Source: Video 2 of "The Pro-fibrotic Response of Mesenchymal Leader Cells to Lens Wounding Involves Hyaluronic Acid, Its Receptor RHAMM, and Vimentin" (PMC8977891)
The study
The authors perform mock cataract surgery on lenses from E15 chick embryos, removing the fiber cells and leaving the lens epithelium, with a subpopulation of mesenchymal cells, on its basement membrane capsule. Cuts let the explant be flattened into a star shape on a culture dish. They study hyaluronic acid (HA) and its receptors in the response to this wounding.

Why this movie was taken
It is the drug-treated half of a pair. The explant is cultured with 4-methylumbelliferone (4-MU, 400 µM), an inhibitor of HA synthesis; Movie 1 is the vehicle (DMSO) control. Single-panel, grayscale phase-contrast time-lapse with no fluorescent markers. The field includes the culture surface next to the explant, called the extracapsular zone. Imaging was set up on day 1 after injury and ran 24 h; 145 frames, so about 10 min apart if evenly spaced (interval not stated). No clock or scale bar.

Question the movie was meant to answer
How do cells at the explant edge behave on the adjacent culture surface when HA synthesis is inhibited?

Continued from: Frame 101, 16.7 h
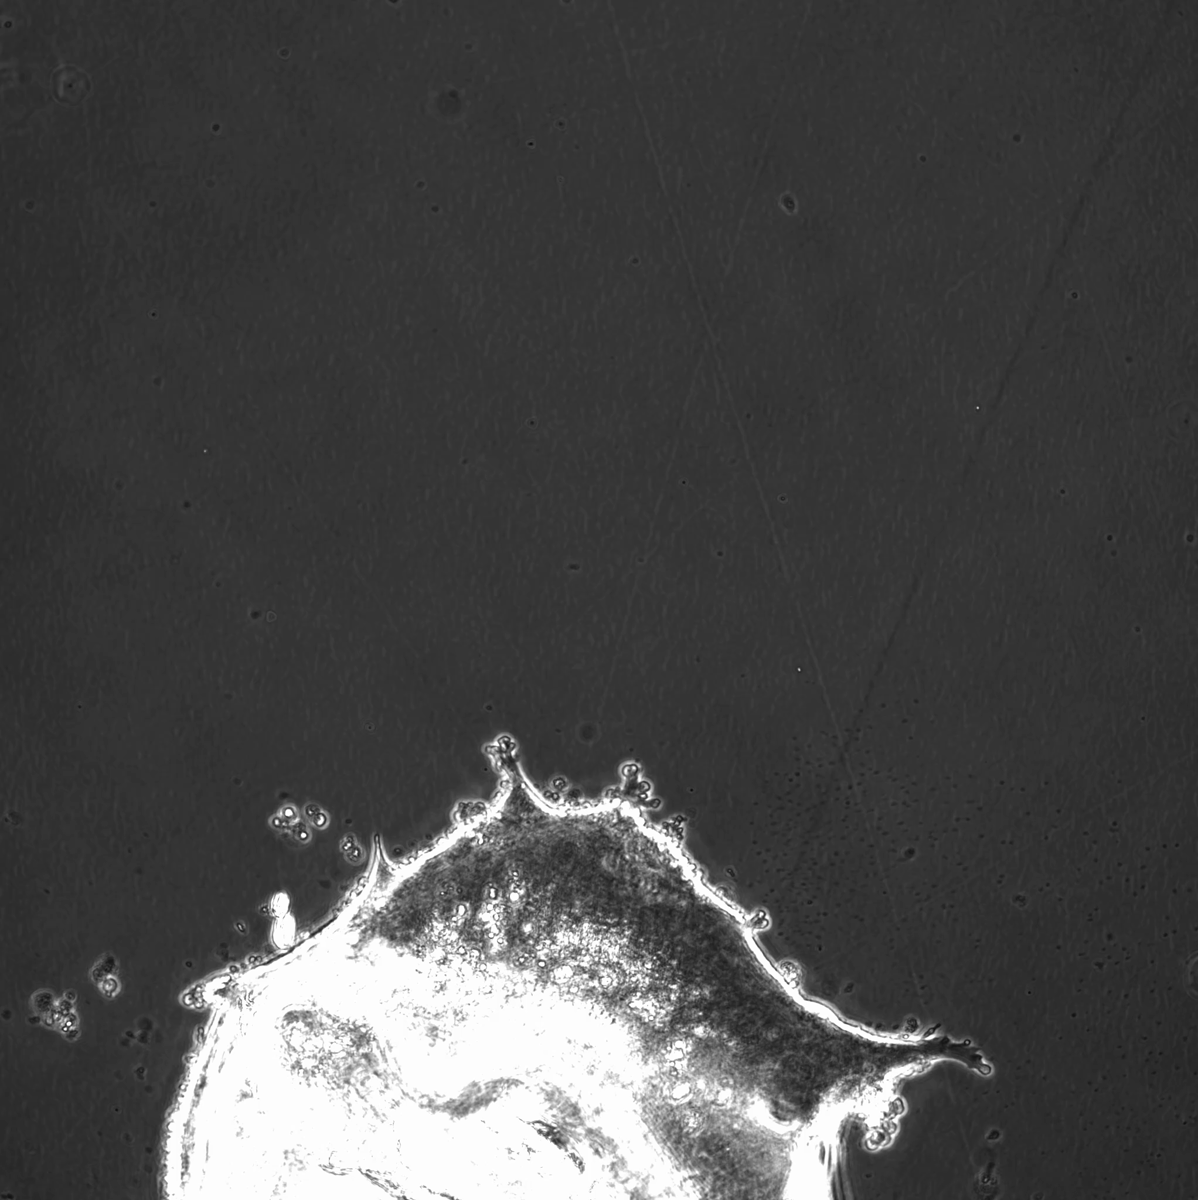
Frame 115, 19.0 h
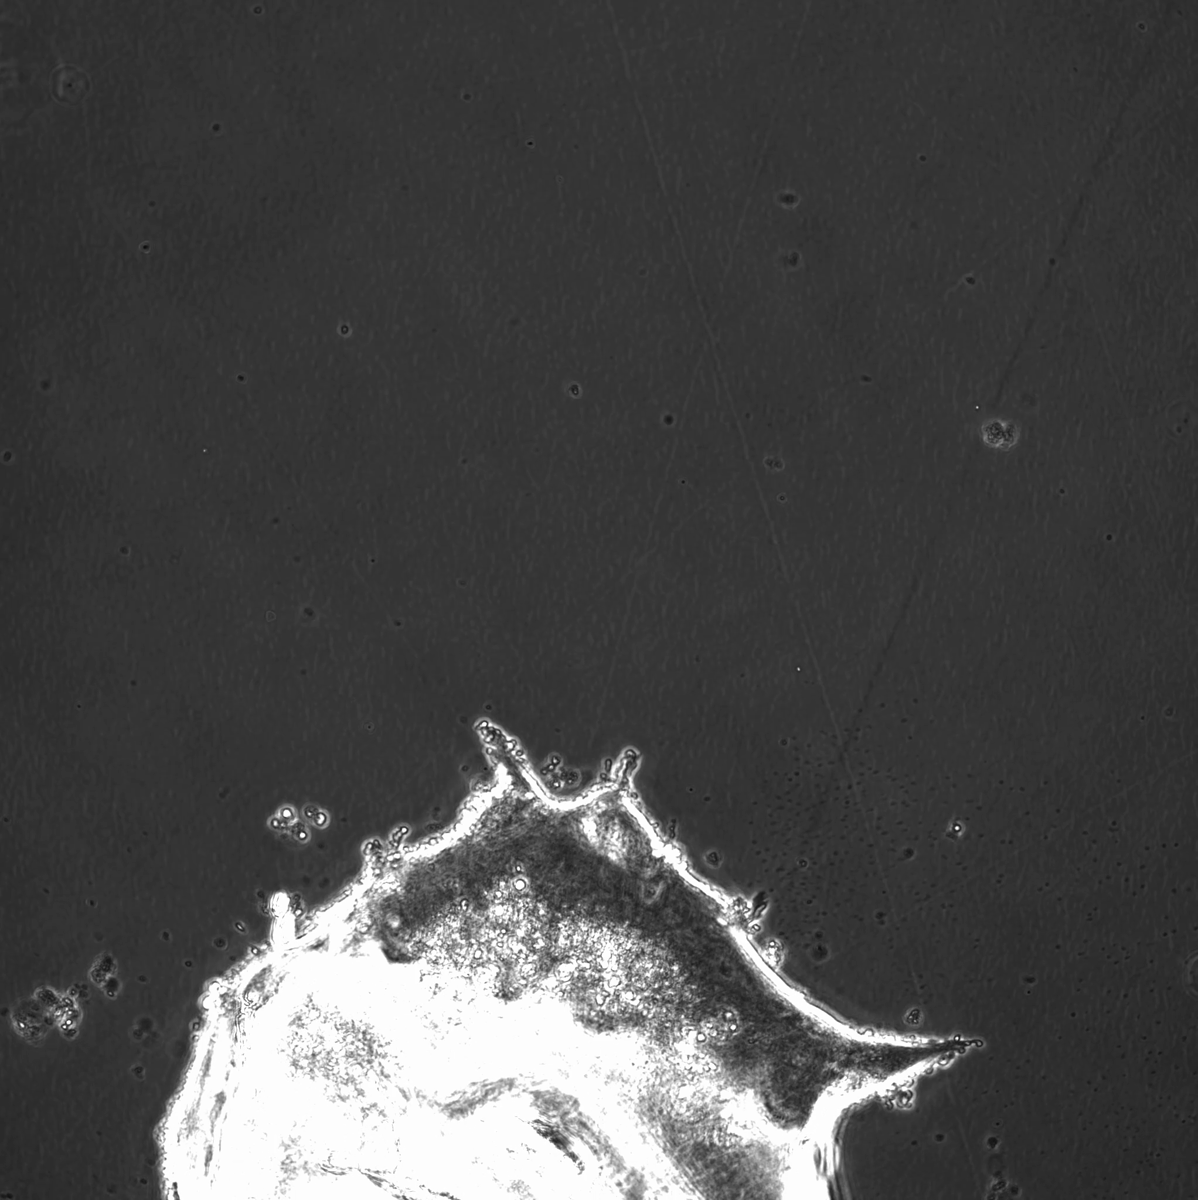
The cells now share the load between two horns at the tip and a single wedge at the lower side corner. The upper stalk lengthens and leans away from the old tip, where the rebuilt corner rises into a second horn by 17.8 h. The margin between them sags into a deep arc, supporting the idea of tension between paired anchors. The second horn then slims and slightly shortens by 19.0 h, so its hold may be weakening.

At the lower corner, the taper's end pulls in by about 17.5 h, then re-extends as a finer point. The shorter contact beside it draws into the same wedge, and sheet tissue fills almost to the point. My "most dependable hold" still fits the corner, though not its leading process.

On the opposite flank, cells lose the thin spike by 17.0 h, leaving rounded cells or blebs; the corner lower down later blunts as the neighbouring margin loses its inward bow, probably as local tension falls. The new body on the dish drifted in. In 4-MU, still no cell has visibly migrated free.

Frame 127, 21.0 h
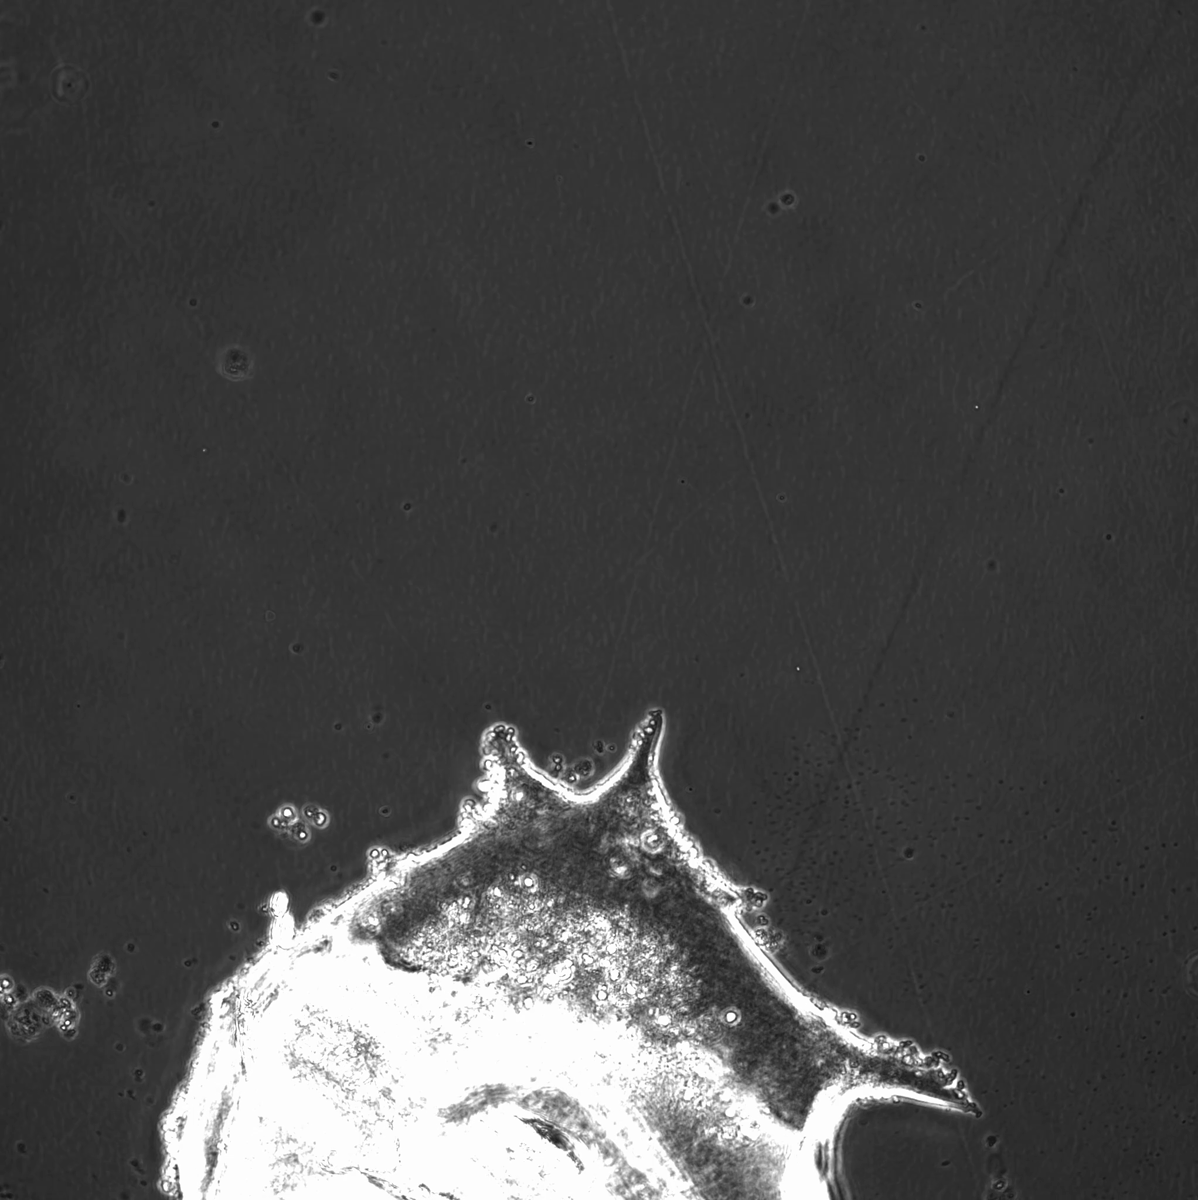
The tip cells have rebuilt the second horn into a load-bearing anchor, so my suggestion that its hold was weakening was wrong. The horn thickens by 19.3 h, lengthens mainly between 19.3 and 20.0 h, then holds to 21.0 h as a fine point with sheet tissue drawn into its base. Both adjoining margins bow more deeply, consistent with tension around a firm contact. The first horn stays but shortens slightly, its end blunt and crowded with rounded cells or blebs.

At the lower side corner, cells swap one hold for another. The wedge forks by 19.7 h; the branch farther from the tip extends by 20.0 h, while the old point recedes into a beaded margin. The new point then slips back only slightly, so the corner turns rather than advances.

Mid-flank, a beaded process pulls the margin into a corner by 20.0 h, then shrinks. A process on the opposite flank is gone by 20.3 h. In 4-MU, still no cell has visibly migrated free.

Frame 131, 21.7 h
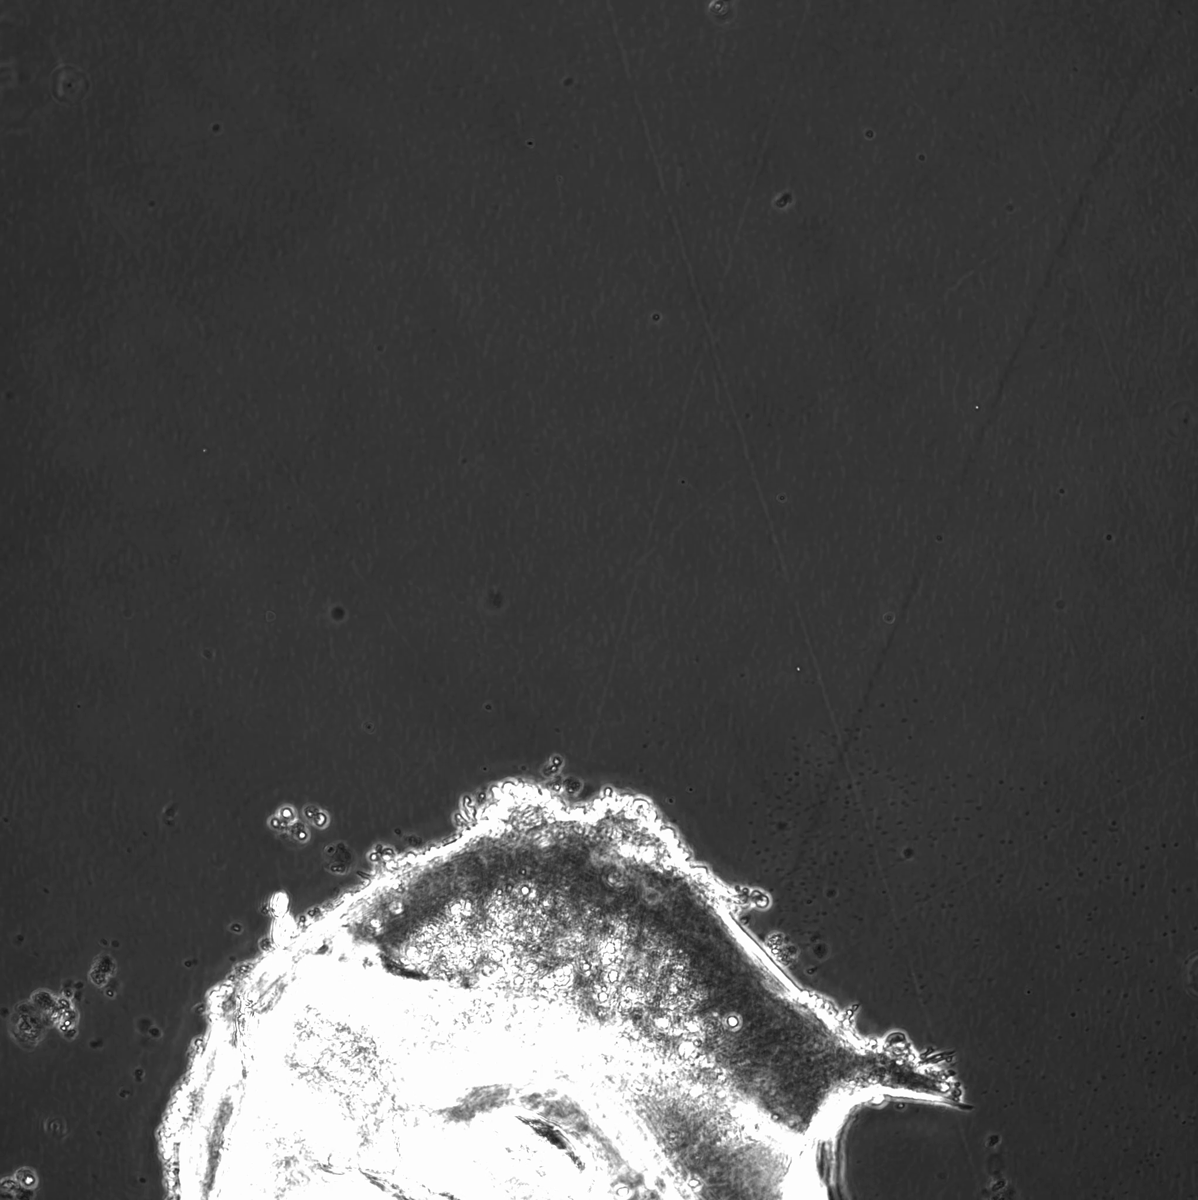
The tip loses both anchors at once, and its contractile tissue snaps back within about one frame interval. The second horn thins and its side roughens with beads by 21.5 h, perhaps as its contacts weaken, while the first keeps its rounded cap. By 21.7 h both are gone, leaving a blunt, thickened rim crowded with rounded, refractile cells or blebs. Load shed by one failing horn may have overwhelmed the other, although a shared contraction could also release both; their order is unresolved. Marks deeper in the flap barely move, so the recoil is largely confined to the tip, and the arc between the horns nearly disappears, as expected when tension is released.

I was wrong to read the second horn as a firm contact: carrying load did not make it durable. At the lower side corner, the point slips back slightly but holds. In 4-MU, still no cell has visibly migrated free.

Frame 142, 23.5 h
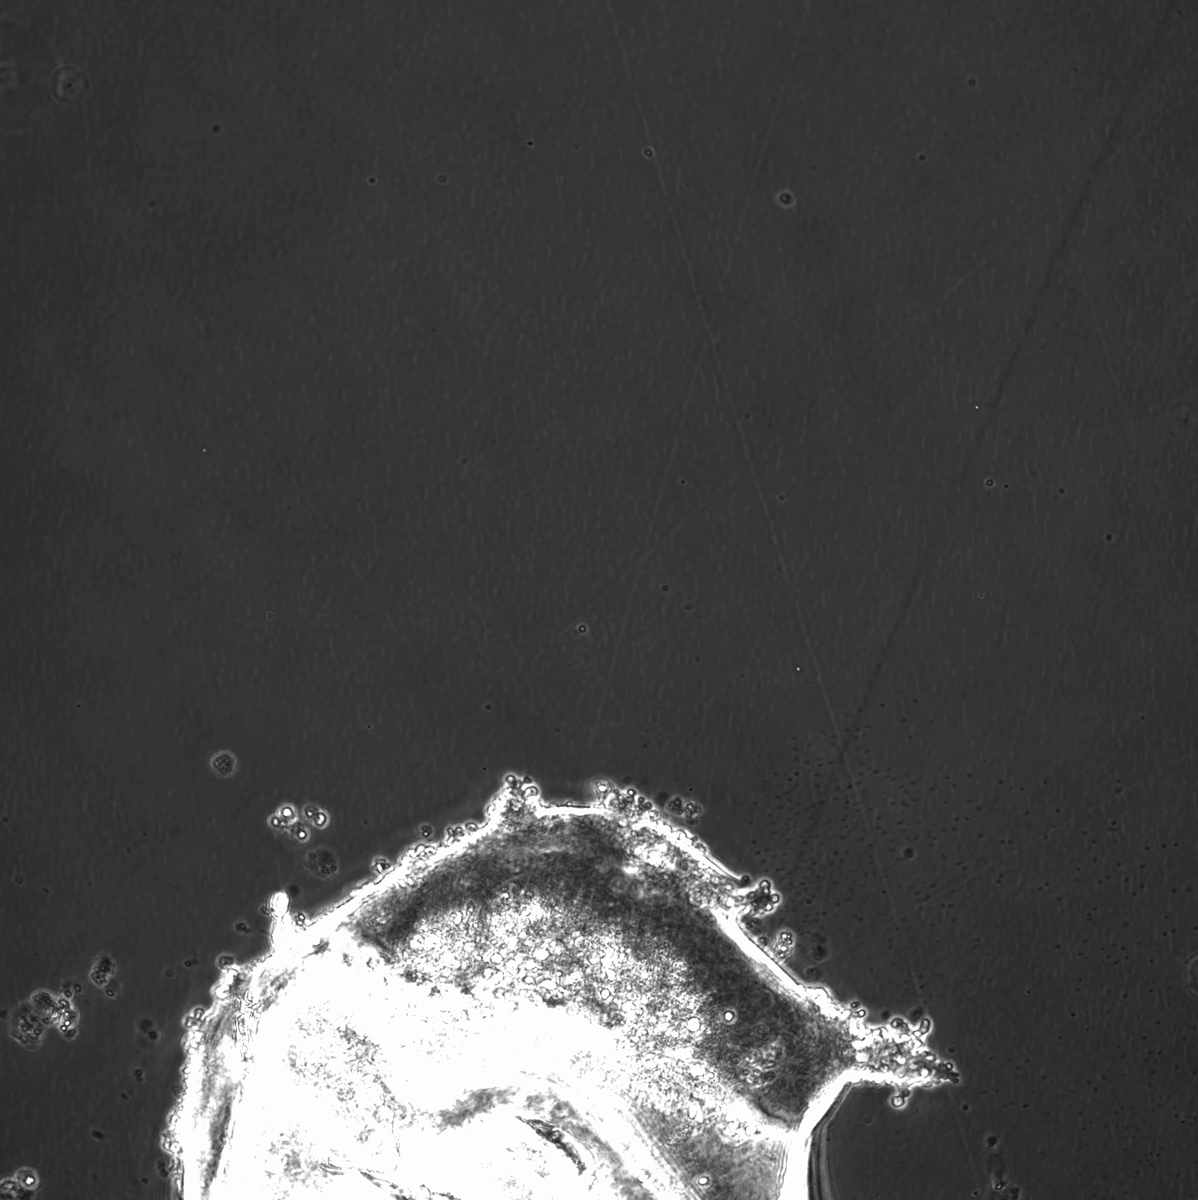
The tip cells restart anchoring within an hour of the double collapse, showing that recoil did not exhaust their ability to protrude. The blunt rim regains a corner on one side by 22.0 h and a second by 22.7 h, with a smooth margin between them as if tension had returned. The second corner then subsides into a beaded edge by 23.2 h; the first remains, but both are shorter than the lost horns.

Along the flank toward the lower corner, cells keep a short process throughout and lengthen it slightly. By 23.5 h the margin reaches into its base, so it probably bears load. The lower corner sheds its fine point by 22.0 h and pivots toward the tip, leaving a beaded wedge that still holds.

A rounded body drifts toward the tip and is not outgrowth. Nearly a day of protrusion, pulling and recoil in 4-MU has produced local gains but no visible free migration. This fits a need for new HA in sustained outgrowth, but the DMSO control must establish it.

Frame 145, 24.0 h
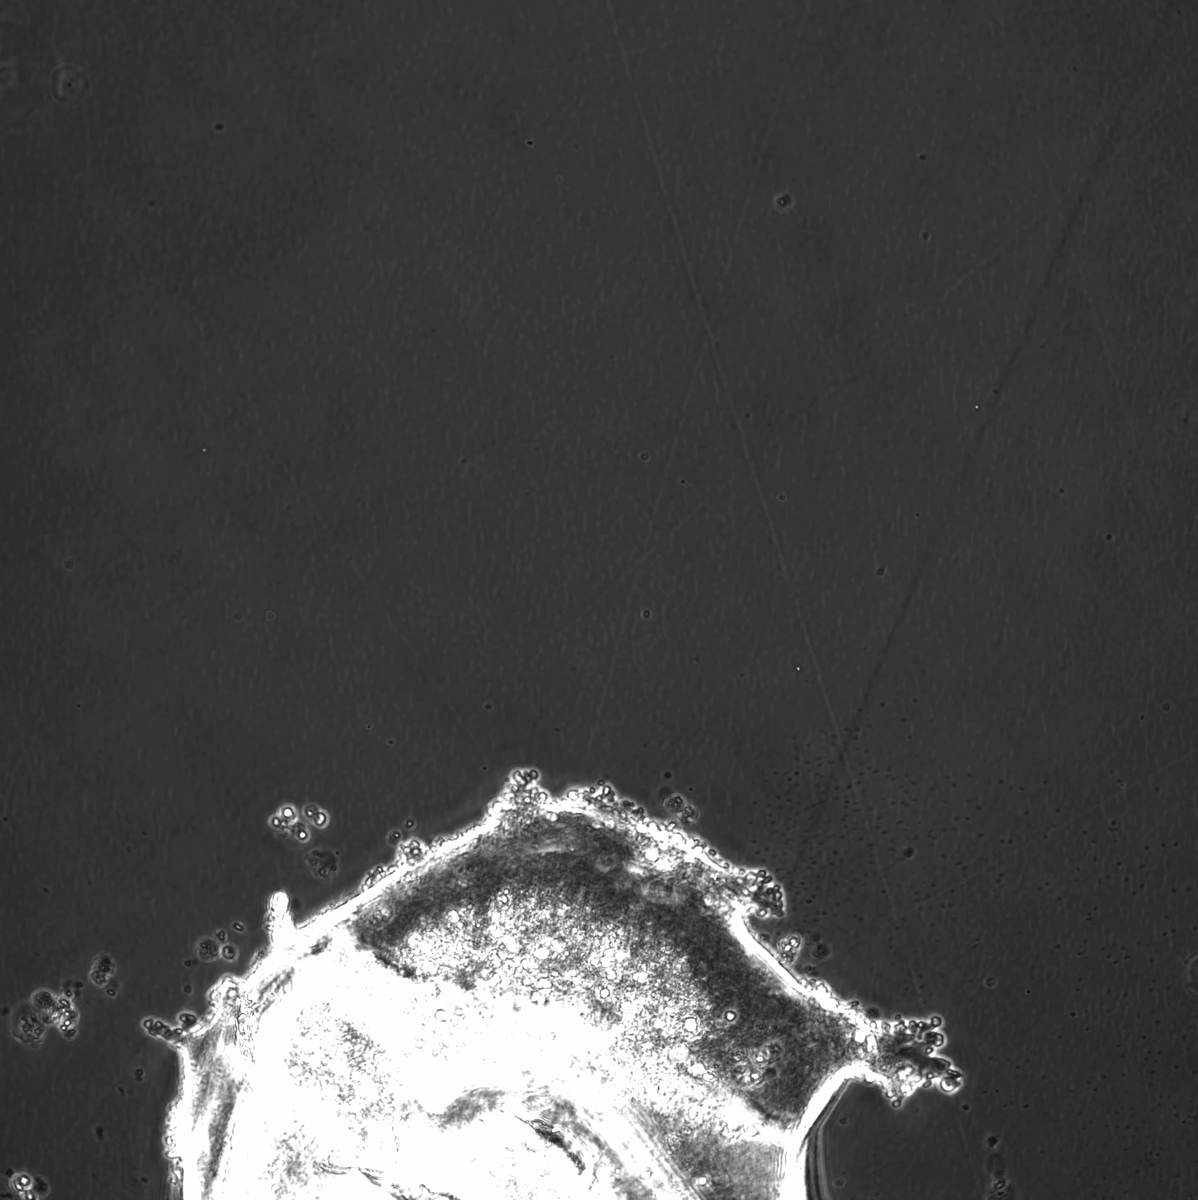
The edge cells end the day still protruding and gripping locally, so failed outgrowth in 4-MU is not a general loss of motility. On the opposite flank, cells extend a beaded process between 23.7 and 24.0 h, and the margin rises into a point at its base, a sign that it probably bears load. The short process on the flank toward the lower corner broadens as sheet tissue fills its base into a blunt shoulder. The lower corner's wedge splits into two prongs by 23.8 h, with darker, perhaps flatter tissue between them, but its reach barely changes.

The tip keeps one corner, while the rest stays a beaded edge. A rounded body drifts to the upper flank and is not outgrowth.

After 24 h, no cell has visibly migrated free. Probably new HA helps turn such short-lived holds into sustained outgrowth, but 4-MU can also have effects beyond HA, so the DMSO control and HA-specific tests must decide.

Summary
A lens epithelium wounded by fiber cell removal, its capsule cut into flaps, meets free edges and an open culture surface. Here its edge cells, cultured in 4-MU, repeatedly extend processes, grip and bend the margin, but lose most holds. Inward arcs between anchors and rapid recoil suggest contractile tissue pulling on weak adhesions. Short processes turn over from 0 h. Cells spread at the lower side corner by 2.5 h, and the tip and corner both draw the sheet a little outward by 3.3 h. Several anchors fail by 6.2 h. The tip advances again between 9.3 and 10.0 h, holds to 14.0 h, then collapses by 14.2 h. Two new horns share the load by 19.0 h and both recoil by 21.7 h. The lower corner keeps the clearest lasting gain, by exchanging contacts, and the flank beside it also ends somewhat farther out. At 24.0 h the tip lies close to where it began, while cells still protrude. Bodies appearing on the dish drifted in.

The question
With HA synthesis inhibited, edge cells protrude onto the culture surface and pull tissue locally, but none visibly leaves to migrate across the extracapsular zone. The 0.0, 5.5, 12.5, 19.0 and 24.0 h frames show that zone still empty of spread, migrating cells; the spike at 3.3 h, the tip at 13.7 h and the corner at 20.0 h show attached outgrowth at its furthest, and 14.0–14.2 and 21.5–21.7 h show its failure. In the paired DMSO movie a leader protrusion also retracts at times, but it recovers, and dark, spread cells follow into its base. Its end finishes roughly four times farther from its start than the lower corner does here, if the magnification is the same, and late in that movie an elongated spread cell or group lies beyond the sheet. The contrast supports 4-MU blocking sustained leader extension, not protrusion itself. It answers only partly whether HA is responsible: this is one explant of each kind, HA was not measured in either movie, and 4-MU has HA-independent effects in other cells (PMC8369759), so replicates and HA-specific tests are needed.

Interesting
First, both tip horns collapsed together by 21.7 h, as the single tip had between 14.0 and 14.2 h. Load passing from one failing anchor to its neighbour, or a shared contraction, could explain the double loss. The recoil is certain, its cause speculative. Faster imaging with traction force microscopy and paxillin and myosin reporters, plus mild myosin inhibition, would test it.

Second, the lower corner outlasted the tip, perhaps because several cells share its load (two neighbouring extensions merged there by 2.2 h) or because it contains more mesenchymal leader cells or residual HA. I am confident of the difference in this explant, but not of the reason. Leader cell markers, HA-binding protein staining and laser ablation of single contacts could separate these.

Third, the thin flap, mostly dark at 0.0 h, becomes increasingly granular and refractile, broadly so by 19.0–24.0 h. The DMSO flap also accumulates rounded, refractile bodies in its second half, so this is probably not specific to 4-MU and may reflect rounding, multilayering or death in culture. The margin differs more: here it is crowded with rounded cells or blebs, while the DMSO leader edge is mostly smooth and flat. Poor spreading, blebbing under contraction or toxicity are possible. Confidence is low. Confocal sections, live membrane and caspase markers, and 4-MU washout would help.

